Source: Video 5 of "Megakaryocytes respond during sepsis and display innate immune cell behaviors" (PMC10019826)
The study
The authors count megakaryocytes, the precursors of platelets, in tissue and blood from sepsis patients, and test in vitro how megakaryocytic cells behave when exposed to microbial material.

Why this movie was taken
It belongs to the microfluidic assays. Meg-01 cells (human megakaryoblastic leukemia line) are loaded in the main channel, at the bottom of the frame. A comb of four narrow channels (about 4.5 µm wide, 10.5 µm high in the methods) joins one connecting channel leading up to a circular well, 200 µm across. The well was primed with zymosan particles and E. coli LPS (220 pg/mL in the paper's combined condition), and the main channel was then washed to set up a gradient. Transmitted light with overlay: zymosan red, nuclei blue (Hoechst). Single panel, no scale bar. The methods give one image every 10 min for 18 h; the printed clock runs 00:00 to 18:00, although the caption says 8 hours.

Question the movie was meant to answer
What do the Meg-01 cells do over time, in position and in shape, when the connected well contains zymosan and LPS?

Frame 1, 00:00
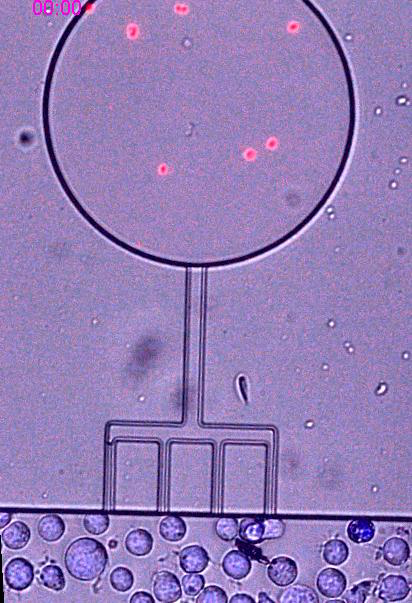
Meg-01 cells are megakaryoblast-like: large, often polyploid, and able to extend processes and shed platelet-like fragments. Megakaryocytes are known from other work to carry Toll-like receptors, including TLR4 for LPS and TLR2 for yeast-wall material such as zymosan, and to migrate toward chemokines in marrow. Whether microbial material alone draws these cells in is what the assay probes. Soluble LPS, and perhaps molecules released from zymosan, should diffuse from the well down the connecting channel and out through the four comb channels, so cells at those mouths should meet the steepest cue. The gradient itself is invisible here. To follow it, a cell must polarize, push a protrusion into a 4.5 µm gap and squeeze its nucleus through.

At time zero the cells are still confined to the main channel. Most are round and unpolarized, roughly 15 µm across judged against the 200 µm well, with one nearly twice that, consistent with varied ploidy. A few carry small surface blebs or projections. One cell near the wall has intense, compact Hoechst signal, so it is possibly dying. Several cells already lie against the wall near the channel mouths, probably placed there by loading. The comb holds no cells, and the well holds only scattered zymosan particles.

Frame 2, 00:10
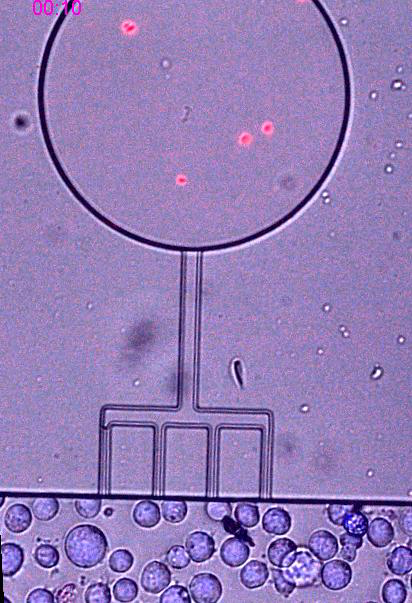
The Meg-01 cells have not begun a directed response. They have changed neighbours in the main channel, but most are still round, with no clear leading edge, and all four comb channels remain empty. Rounded cells regrouping without polarizing suggests settling, residual flow or jostling more than crawling, although ten-minute sampling cannot exclude brief active movement. The whole device shifted in view, so only displacement relative to the channel walls counts.

Cells still touch the wall near the mouths, but it is partly a different set, so contact there is not yet evidence of attraction. Some zymosan particles have also shifted within the well while a pair kept its spacing; probably some are loose and others are stuck.

The cell with intense Hoechst signal remains near the wall, its signal now clumped, which strengthens the suspicion of chromatin condensation and death. A large cell deeper in the channel looks bright and coarsely granular, possibly blebbing or vacuolated. Neither can be tied to the microbial cue this early.

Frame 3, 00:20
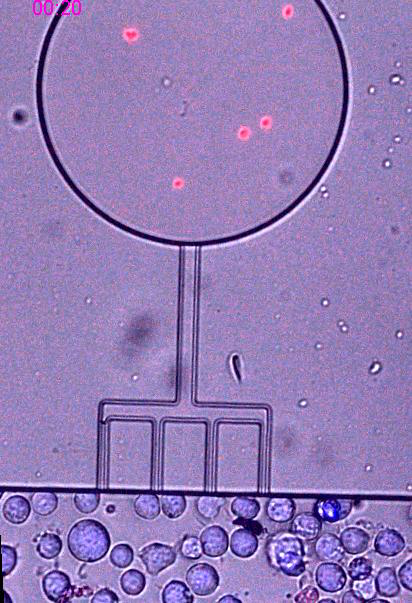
The Meg-01 cells may be starting to change shape, but none has entered the comb. The row along the wall has largely kept its order and its place relative to the channel mouths, while many cells deeper in the channel have shifted. Wall cells are therefore probably lightly attached or sheltered from residual flow; holding position there is not yet chemotaxis.

One pale wall cell now sits squarely under the third mouth from the left, with a thin, faint bulge on one side. This could be early spreading or a bleb. A cell farther back has become angular, probably from cortical actin remodelling or contact with neighbours, but it has no clear front toward the comb.

Granular, roughly cell-sized clumps with zymosan-channel signal lie deep in the main channel. They could be zymosan that escaped the wash or dying cells with red autofluorescence; if zymosan, the cue is not confined to the well.

The intensely Hoechst-positive wall cell now has a compact nuclear signal, and the large granular cell has gained a bright Hoechst patch. Both fit membrane damage with chromatin condensation, though overlap with other cells is possible. In the well, some zymosan particles drift while the pair stays put, supporting the loose-versus-stuck reading.

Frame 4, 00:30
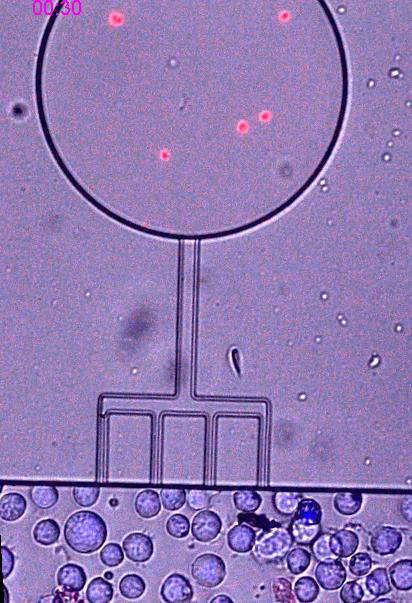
The Meg-01 population still shows no directed response: all four comb channels remain empty and most cells are round. The most informative cell is the pale one at the third mouth. Its body has shifted several micrometres sideways toward its neighbour, while its thin bulge persists as a faint veil now lying beneath the mouth. Ordinary blebs usually retract within a minute or two, so this could be a spreading lamella or a stable blister on a damaged cell. It has not entered the channel.

The cell thought to be dying has probably left the wall and now overlaps another cell roughly 15 µm away. If so, passive transport alone can produce displacements this large. The granular cell no longer shows a clear Hoechst patch, so overlap probably explains the earlier signal, and the angular cell has apparently rounded, weakening the case for early polarization.

Loose zymosan particles have drifted again while the pair stays fixed; Brownian motion or weak convection could explain this.

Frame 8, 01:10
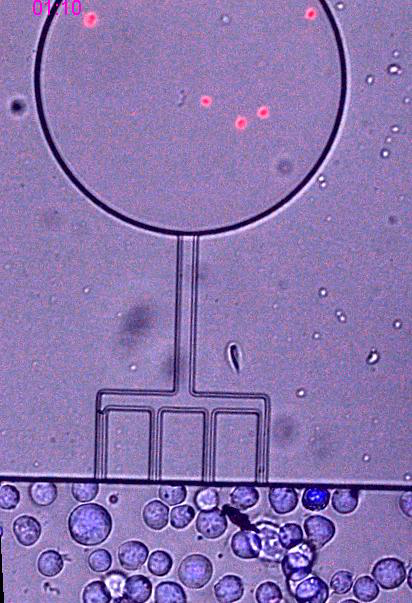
The Meg-01 cells still show no chemotaxis at 70 minutes: no cell body has entered the comb, and most cells remain round. The pale cell at the third mouth lost its veil progressively, then rounded and became smaller and brighter while staying against the wall. A spreading lamella leading into the gap now looks unlikely. A resorbed blister, a retracted protrusion or early shrinkage would fit, and viability cannot be judged here.

The strongly Hoechst-positive cell returned to the wall within ten minutes and stayed there, so even a probably dying cell can occupy the cue-facing edge passively. Behind it, cells have gathered more tightly around the granular cell, some with flattened contacts or an angular outline, suggesting adhesion or crowding. One cell farther back bears a short, thin projection not aimed at the comb. A dark speck in the fourth channel is too small to call a cell entry.

One loose zymosan particle travelled about 45 µm, away from the outlet, and others moved differently; Brownian motion alone could account for this distance.

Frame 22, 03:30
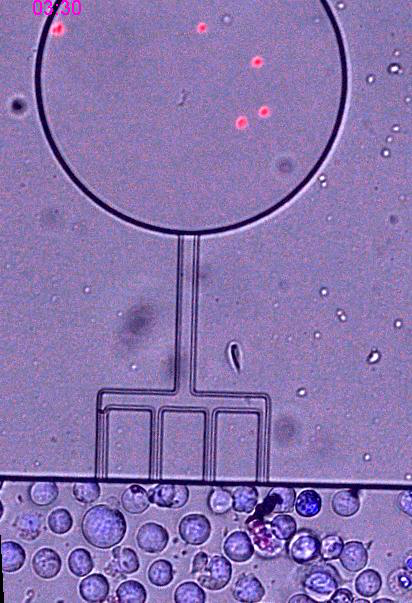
The Meg-01 cells still send no body into the comb after 3.5 hours, but possible microbial material has moved in among them. A cell-sized clump with zymosan-channel signal, previously at the edge of view, lay between cells by 01:20, then reached and stayed with the bright granular cell. A residual zymosan aggregate adhering to that cell fits best; uptake or an autofluorescent dying cell remains possible. If it is zymosan, the intended gradient is less clean.

The speck in the fourth channel reached the connecting channel, about 45 µm in roughly two hours, with a pause and at least one backward step. Thermal diffusion could carry a particle this small that far, so it gives no evidence of steady flow toward the well. It could be debris or a cell fragment.

One cell near the wall briefly drew out a bulb-tipped process away from the comb, so shape change need not be chemotactic. The pale cell persists, less bright, making progressive shrinkage less likely. The strongly Hoechst-positive cell edged off the wall, and another cell has become diffuse and granular, probably degenerating.

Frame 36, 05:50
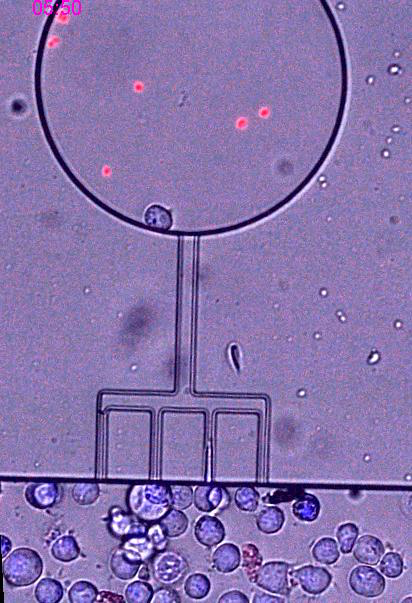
A Meg-01 cell has now crossed from the main channel into the well, the first clear directed passage. Two cells committed to the comb in the same interval: at 03:50 both channels were empty, and at 04:00 cytoplasm filled the whole length of the third and fourth. The fourth-channel cell went through. By 04:20 it was rounding the corner with a thin tail still in the gap, then it climbed the connecting channel as a compact plug at about 3 µm/min, and by 05:30 sat in the well, round again and about 17 µm across. Its cortex and nucleus probably deformed under actomyosin force. It lingers by the outlet, touching no zymosan.

The third-channel process reached past the junction by 04:10, withdrew to about 28 µm by 04:20, and has since fluctuated between roughly 18 and 37 µm with its body, perhaps held back by its nucleus, outside. Near-simultaneous entry could reflect a shared pressure change, but the two then moved in opposite directions. The earlier speck wandered past the base of the connecting channel without climbing it, so steady flow toward the well is unlikely.

The zymosan-like clump has separated from the bright granular cell, weakening uptake. Most cells remain round, and one crossing cannot establish attraction.

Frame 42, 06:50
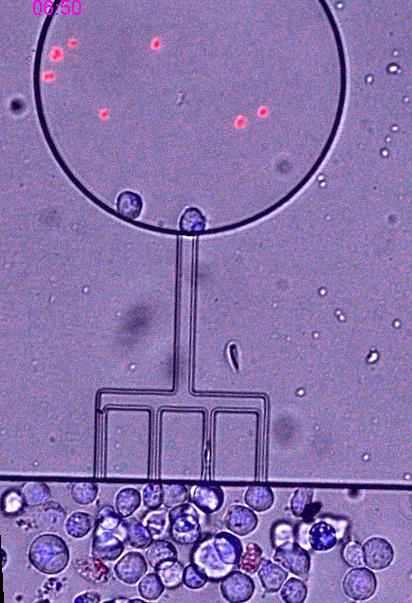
A second Meg-01 cell has made the full passage into the well, and faster than the first, so migration is now repeated rather than a single event. It put a process into the fourth comb channel by 06:10, had its whole body in the connecting channel by 06:20, then moved at about 6 µm/min and was rounding up at the well's outlet by 06:50. In transit it had a large front portion and a smaller rear lobe, probably a contracting tail behind a confined front; no fragment was visibly shed.

Other cells probe without committing. The process in the third channel reached nearly its full length at 06:00, shortened, then regrew with a bead-like swelling, while a short one in the second channel came and went. These retractions suggest cells control their processes and argue against strong steady flow toward the well. Still, both crossers used the fourth channel, so lower resistance there remains possible.

The first crosser slid about 20 µm along the well wall without contacting zymosan, so capture or uptake is not shown.

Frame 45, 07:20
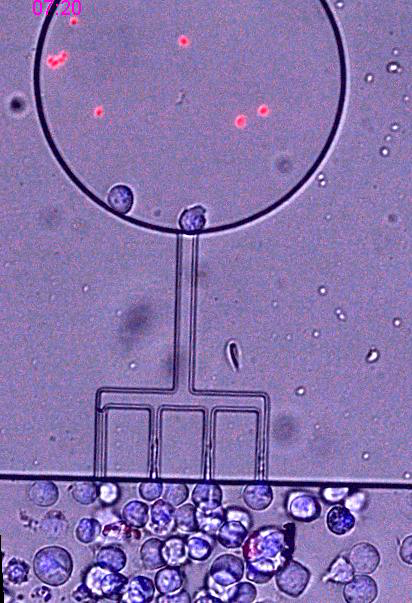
Several Meg-01 cells now reach into the comb, but none commits its body. The third-channel cell extended its process from about 26 to 44 µm by 07:00, almost to the junction, then drew it back to roughly 28 µm by 07:20. Between 07:10 and 07:20, cells at the second and fourth mouths sent in processes about 30 and 20 µm long. The third process did not lengthen with them, which argues against one pressure pulse pushing all three. Probing in three channels also shows that engagement is not limited to the fourth. Bodies still round at the mouths probably reflect the nucleus resisting entry or weak rear contraction. The beaded processes recall proplatelets, but no fragment separates.

The second crosser, round at 06:50, grew a lobed edge facing the well by 07:10, probably blebs or actin ruffles after confinement; the first stays round, and neither touches zymosan.

In the main channel, the zymosan-like clump overlapped a bright cell at 07:10, then lay at its rim, favouring surface contact over uptake.

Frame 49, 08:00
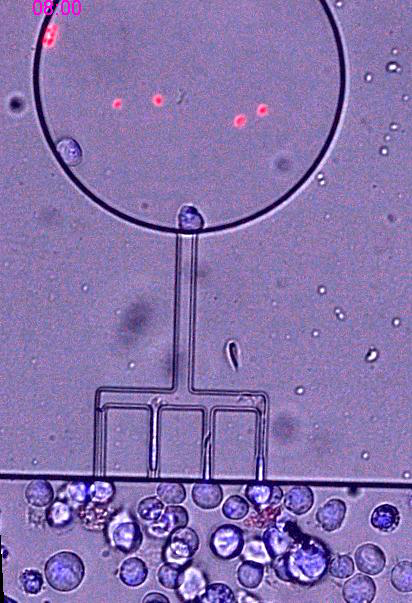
A third Meg-01 cell has now committed its whole body to the comb, through the second channel, which weakens the idea that only the fourth is passable. With just a process inside at 07:20, it vanished from the mouth by 07:30 and became a Hoechst-positive column, its nucleus probably stretched along the gap. By 07:40 its rear had left the entrance and its front spread as a ruffled veil toward the connecting channel. The front then drew back and the cell stalled, perhaps from nuclear drag or weak traction.

In the fourth channel, a cell lengthened its process to the junction by 07:50, then fanned it around the corner; Hoechst signal in the lower channel at 08:00 suggests nuclear entry. The third-channel process still only fluctuates.

The first crosser, still until 07:40, became oval and moved about 40 µm along the well wall in 20 minutes. Crawling toward the zymosan aggregate on that wall is possible, but drift is not excluded and they do not touch. The second crosser lost its lobes and stays at the outlet.

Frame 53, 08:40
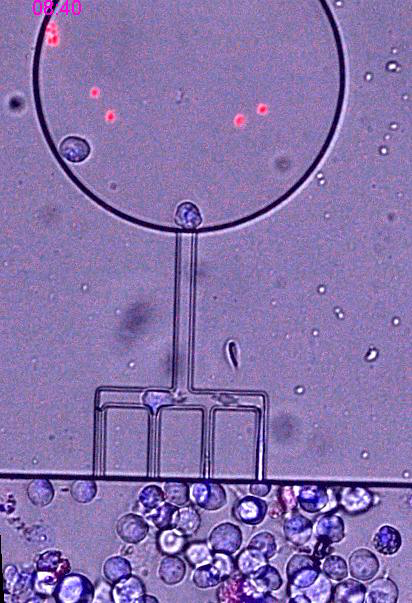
The third migrating Meg-01 cell has cleared its constriction, with its Hoechst-positive body now spread as a wedge in the connecting channel. It stayed a narrow column through 08:20, pushing a thin veil into the junction, then emptied most of its body into the wider space by 08:40, leaving a short rear taper. A slow squeeze followed by quick release suggests nuclear confinement was rate-limiting, with rear contraction probably helping.

The fourth-channel cell is following: its Hoechst-positive column lengthened to about 30 µm, while the rounded body at the mouth appears to shrink, as if its contents are feeding inward. Its ruffled front advances and retracts past the corner. The third-channel process reached about 38 µm at 08:20, then withdrew to under 20 µm; opposite behaviours in neighbouring channels favour cell-driven movement over a shared flow.

The first crosser has rounded and stopped, weakening the idea that it was crawling toward zymosan. Clumps with zymosan-like signal lie among main-channel cells, one near the fourth mouth, so cues may not come only from the well.

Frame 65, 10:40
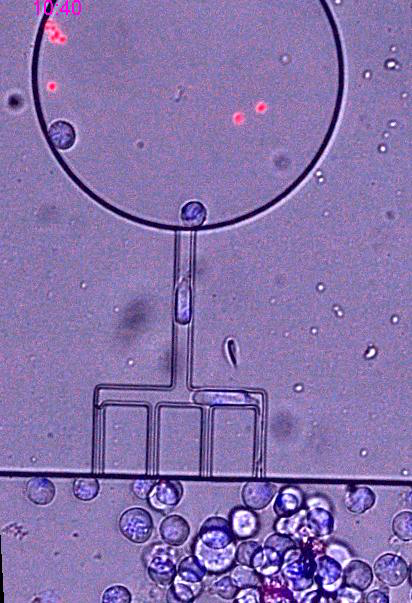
A fourth Meg-01 cell has now cleared the comb, so both slow squeezers are through. In the fourth channel, the rounded body at the mouth dwindled and was gone by 09:40 while its front kept advancing and retracting at the corner; at 09:50 the rear lifted clear of the entrance, but at 10:00 it was back there. Between 10:00 and 10:20 the whole cell escaped into the connecting channel as a blunt plug, with faint Hoechst signal, now about 40 µm long. This repeats the third crosser's slow squeeze and quick release, consistent with a nuclear bottleneck. Beaded material left low in that channel could be a shed tail remnant or a process from the cell now at the mouth.

The third crosser turned toward the well and climbs with a fine pointed front, but slowed from roughly 0.7 to 0.3 µm/min, well below its predecessors. Weak traction or a fading cue could explain this.

At the outlet, the second crosser pinched into two lobes at 08:50 and was a single round body again at 09:00. A large bleb or an abortive division would fit; no separate daughter appears.

The third-channel process has disappeared, so probing can be abandoned. At 09:40 a loose zymosan particle touched or overlapped the first crosser, then separated by 09:50, showing no stable capture.

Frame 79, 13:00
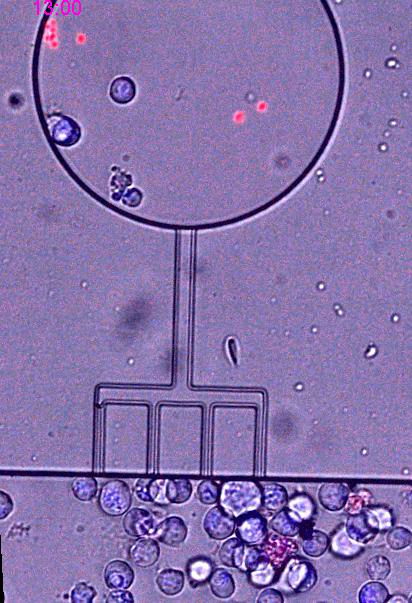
All four migrating Meg-01 cells are now in the well, and the second arrival is breaking up. The fourth crosser turned up the connecting channel by 11:00 and closed on the third at roughly 2 µm/min, while the third moved at about 1 µm/min. Unequal speeds in one conduit favour self-propelled crawling over shared flow. The third came out at 11:30 to 11:40, displacing the second crosser sideways from the outlet; by 11:50 the fourth was out too, and both newcomers rounded up, so their elongated shape was largely imposed by confinement.

The third then moved into the well interior. The fourth travelled about 80 µm along the wall in 40 minutes to overlap the first crosser, bearing fine projections on the way, which fits crawling. None visibly engages zymosan.

The second crosser, still one body at 12:20, was bright and budding by 12:30 and by 12:40 was a cluster of dark beads beside a small round Hoechst-positive body. It lay against the fourth crosser from 12:30 to 12:50 and shifted along the wall with it, so adhesion probably towed it. Apoptotic blebbing fits; platelet-like particle release is possible, but needs functional markers.

The comb is empty again. A cell about 26 µm across sits against the wall near the third and fourth mouths without visibly extending inside. Recruitment has paused, perhaps because the gradient has faded.

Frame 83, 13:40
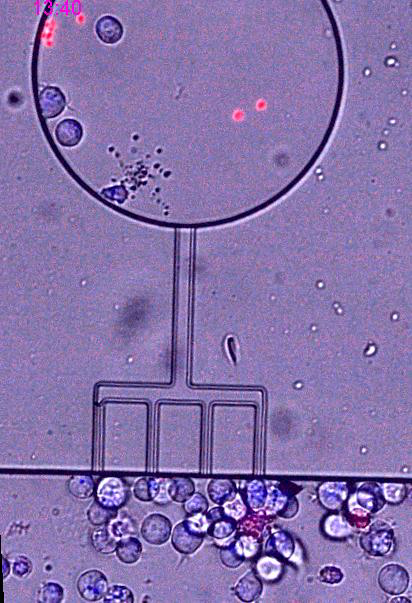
The second crosser has come apart into many small particles, while no new Meg-01 cell enters the comb. The dark beads, compact against the small Hoechst-positive body at 13:10, loosened by 13:20 and by 13:40 reached across about 65 µm. Most are roughly 2 to 4 µm across with no Hoechst signal above background, and the shrunken, angular Hoechst-positive body stays at the wall. The outer beads lie in radial lines rather than at random, several in a row pointing toward the outlet, so thin cytoplasmic threads probably still join them. In other work megakaryocytes release preplatelets as beads on a string (PMC7614665), which this resembles, but apoptotic fragmentation can also draw beaded strands, and no marker here decides. Fragments that have lost the nucleus beside a leftover nucleus fit either.

The two cells at the wall had only overlapped: they separated, and one, the fourth crosser, now bears a hair-thin projection. The interior cell moved about 40 µm toward the zymosan, mostly in one ten-minute step, without touching it; drift remains possible.

In the main channel, cells crowd around a large clump with zymosan-like signal, so local adhesion or a competing cue may be holding back recruitment.

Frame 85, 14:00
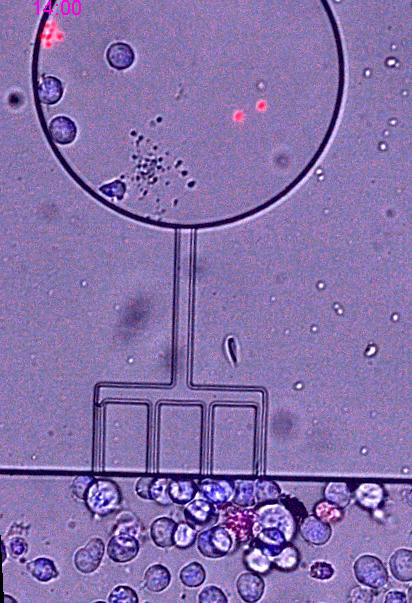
Recruitment of Meg-01 cells remains stalled, although they crowd the mouths of the second to fourth channels. The comb holds no cell body; faint texture just inside the fourth mouth could be the tip of a new process. Behind these cells, the granular clump with zymosan-like signal keeps a changing set of neighbours, including one cell about 26 µm across, so local adhesion still competes with chemotaxis as an explanation. A smaller clump overlapped a bright cell at 13:40, stood free at 13:50, then touched another, so that contact was not stable uptake.

In the well, the interior cell reversed, moving about 18 µm away from the zymosan aggregate on the wall, mostly after 13:50. This weakens the idea that it was homing to that aggregate.

The fragment cloud loosened only slightly and kept a dense core beside the angular Hoechst-positive remnant. The outer beads hold their radial rows, whereas loose zymosan particles in the same well typically shift about 7 µm between frames. Most fragments are therefore still tethered to one another or stuck to the floor. Apoptosis and platelet-like release remain unresolved.

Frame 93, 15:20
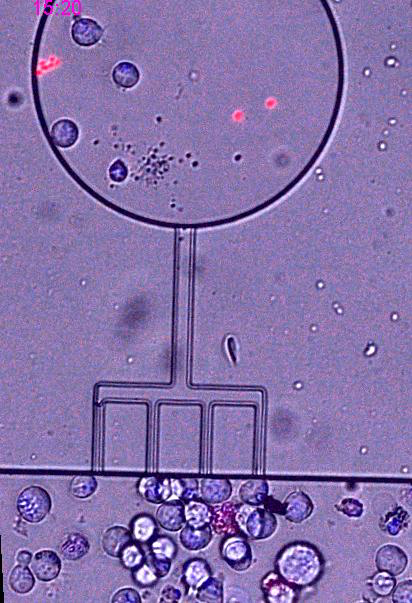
A migrated Meg-01 cell in the well has now made its first convincing contact with zymosan, but did not keep hold of it. The upper wall cell, the fourth crosser, turned angular with projections at 14:10, covered about 32 µm along the wall to overlap the zymosan aggregate by 14:30, then moved past it within ten minutes. The aggregate stayed behind, drawn from a cluster into a row and later farther down the wall; the cell may have pushed or tugged it, but the aggregate also kept turning and shifting with no cell in contact. Engulfment is not seen. The projections favour crawling over drift. The interior cell also sprouted fine projections but wandered out to touch the first crosser around 14:50 and came back, closer to random searching than homing.

One of the two zymosan particles that had stayed fixed came loose after 15:00, with no cell beside it, so loosening and drift need no cell.

A third-channel process grew to roughly 23 µm, beaded, by 14:50, then withdrew: probing continues, but commitment does not. The 26 µm cell left the zymosan-like clump, so that contact was not permanent.

A few outlying fragments spread, and a similar particle now lies in the connecting channel, while the dense core and some radial rows persist, consistent with partial tethering or adhesion.

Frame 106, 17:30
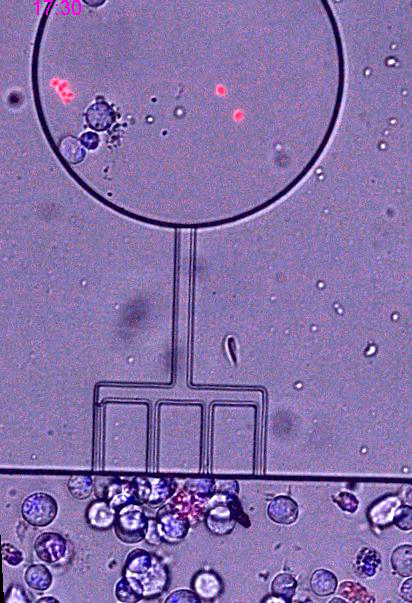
A Meg-01 cell in the well appears to be gathering the remains of the one that broke up, while recruitment stays stalled. The upper wall cell, bearing a bud and fine projections, moved about 55 µm down the well and passed the zymosan aggregate without picking it up. At 17:20 a short process of this cell reached down to the Hoechst-positive remnant, and between 17:10 and 17:30 the remnant and the fragment core shifted roughly 30 to 40 µm to lie beside it, with small beads at its rim. Outlying beads apparently came the same way, the farther ones by up to about 50 µm; some lifted out of focus, and those in the connecting channel were gone by 17:30. The zymosan aggregate and the neighbouring cell barely moved. Hauling in a network of beads still joined by threads probably explains this better than bulk flow, though a local current is possible at this sampling and uptake is not shown.

The interior cell wandered to the far edge of view, fitting search rather than homing to zymosan. A third-channel process reached about 20 µm at 16:20 and about 15 µm at 17:10, withdrawing each time. Cells stay packed around the zymosan-like clump at the mouths, still a possible competing cue.

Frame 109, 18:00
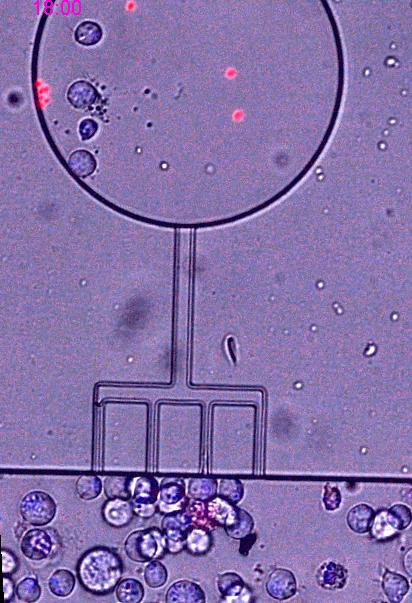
The recording ends with Meg-01 migration into the well still stalled and the earlier arrivals still moving. No body occupies the comb; faint texture just inside the third mouth may be another short process. Cells remain packed beneath the mouths around the zymosan-like clump, whose role as a competing cue is untested.

In the well, the interior cell returned to view with a fine projection, then doubled back roughly 30 µm and rounded, fitting undirected search. The upper wall cell moved about 18 µm and the fragment core followed, now hugging its rim; this strengthens adhesion, while uptake remains unshown. The first crosser parted from the Hoechst-positive remnant, slid about 24 µm along the wall by 17:50 and came part of the way back. The zymosan aggregate drifted about 13 µm to the wall with no cell touching it, so its movements do not report handling by cells.

Three rounded cells plus one Hoechst-positive remnant account for all four crossers. Directed entry occurred, but without a cue-free control here, attraction by zymosan and LPS stays unproven, as does platelet-like release.

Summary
Meg-01 cells are megakaryoblast-like precursors; megakaryocytes carry TLR2 and TLR4, and TLR2 activation promotes Meg-01 differentiation (PMC9864288). To reach the source they must polarize and deform body and nucleus through 4.5 µm gaps. For almost four hours they stayed mostly round in the main channel. At 04:00 cytoplasm filled both the third and fourth comb channels; the third-channel cell withdrew, while the fourth-channel cell reached the well by 05:30. A second crossed in about 40 minutes, by 06:50. From about 07:30 two more squeezed slowly through the second and fourth channels as Hoechst-positive columns, then entered the well by 11:50 and rounded up. Other cells repeatedly extended and withdrew processes, especially in the third channel. From 12:30 the second crosser budded into beads, and by 13:40 these spread in radial rows beside a Hoechst-positive remnant. No further body crossed by 18:00. Surviving arrivals wandered, and around 17:20 one drew in the fragment core. None visibly took up zymosan, although one overlapped an aggregate at 14:30.

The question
The movie answers partly. In position, four of several dozen visible cells moved from the main channel into the well, after a delay: the comb is empty at 00:00 and 01:10, two cells are in the well at 08:00 while others occupy the comb, and all four arrivals are accounted for at 13:40. In shape, round cells sent out processes, became narrow columns or plugs in confinement, then rounded again. One broke into beads (13:40); three rounded cells and a remnant remain at 18:00. Differing speeds, opposite movements in neighbouring channels and retractions favour active migration. None of the paper's movies is described as an unprimed control and the gradient is invisible, so attraction by zymosan and LPS is unproven, as are zymosan uptake and platelet release.

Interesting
1. One migrated cell yielded beads of about 2–4 µm without Hoechst signal above background, in rows that held for over an hour, so they were probably tethered; a neighbour later hauled in the core. Beads on a string are known from proplatelets (PMC7614665), but apoptosis is not excluded. The paper's SDF1-α recordings show cells breaking up similarly, so microbial material is probably not required. I am confident of the breakup, not its cause. Live CD41, annexin V and caspase reporters, with faster imaging and unprimed wells, would help.

2. Two cells crossed quickly, while two stalled as columns before a sudden release. Nuclear size or ploidy may set passage time; moderate confidence. Relate DNA content to transit time, vary channel width, and perturb lamin A/C or myosin II.

3. Clumps with zymosan-like signal lay in the main channel from the first half hour, before any crossing, and cells later gathered around one beneath the mouths while recruitment stalled. Stray zymosan could hold them or act as a competing cue, though gradient decay could also explain the stall; low confidence. Compare thoroughly washed devices, clumps placed deliberately, unprimed wells and a fluorescent gradient tracer.

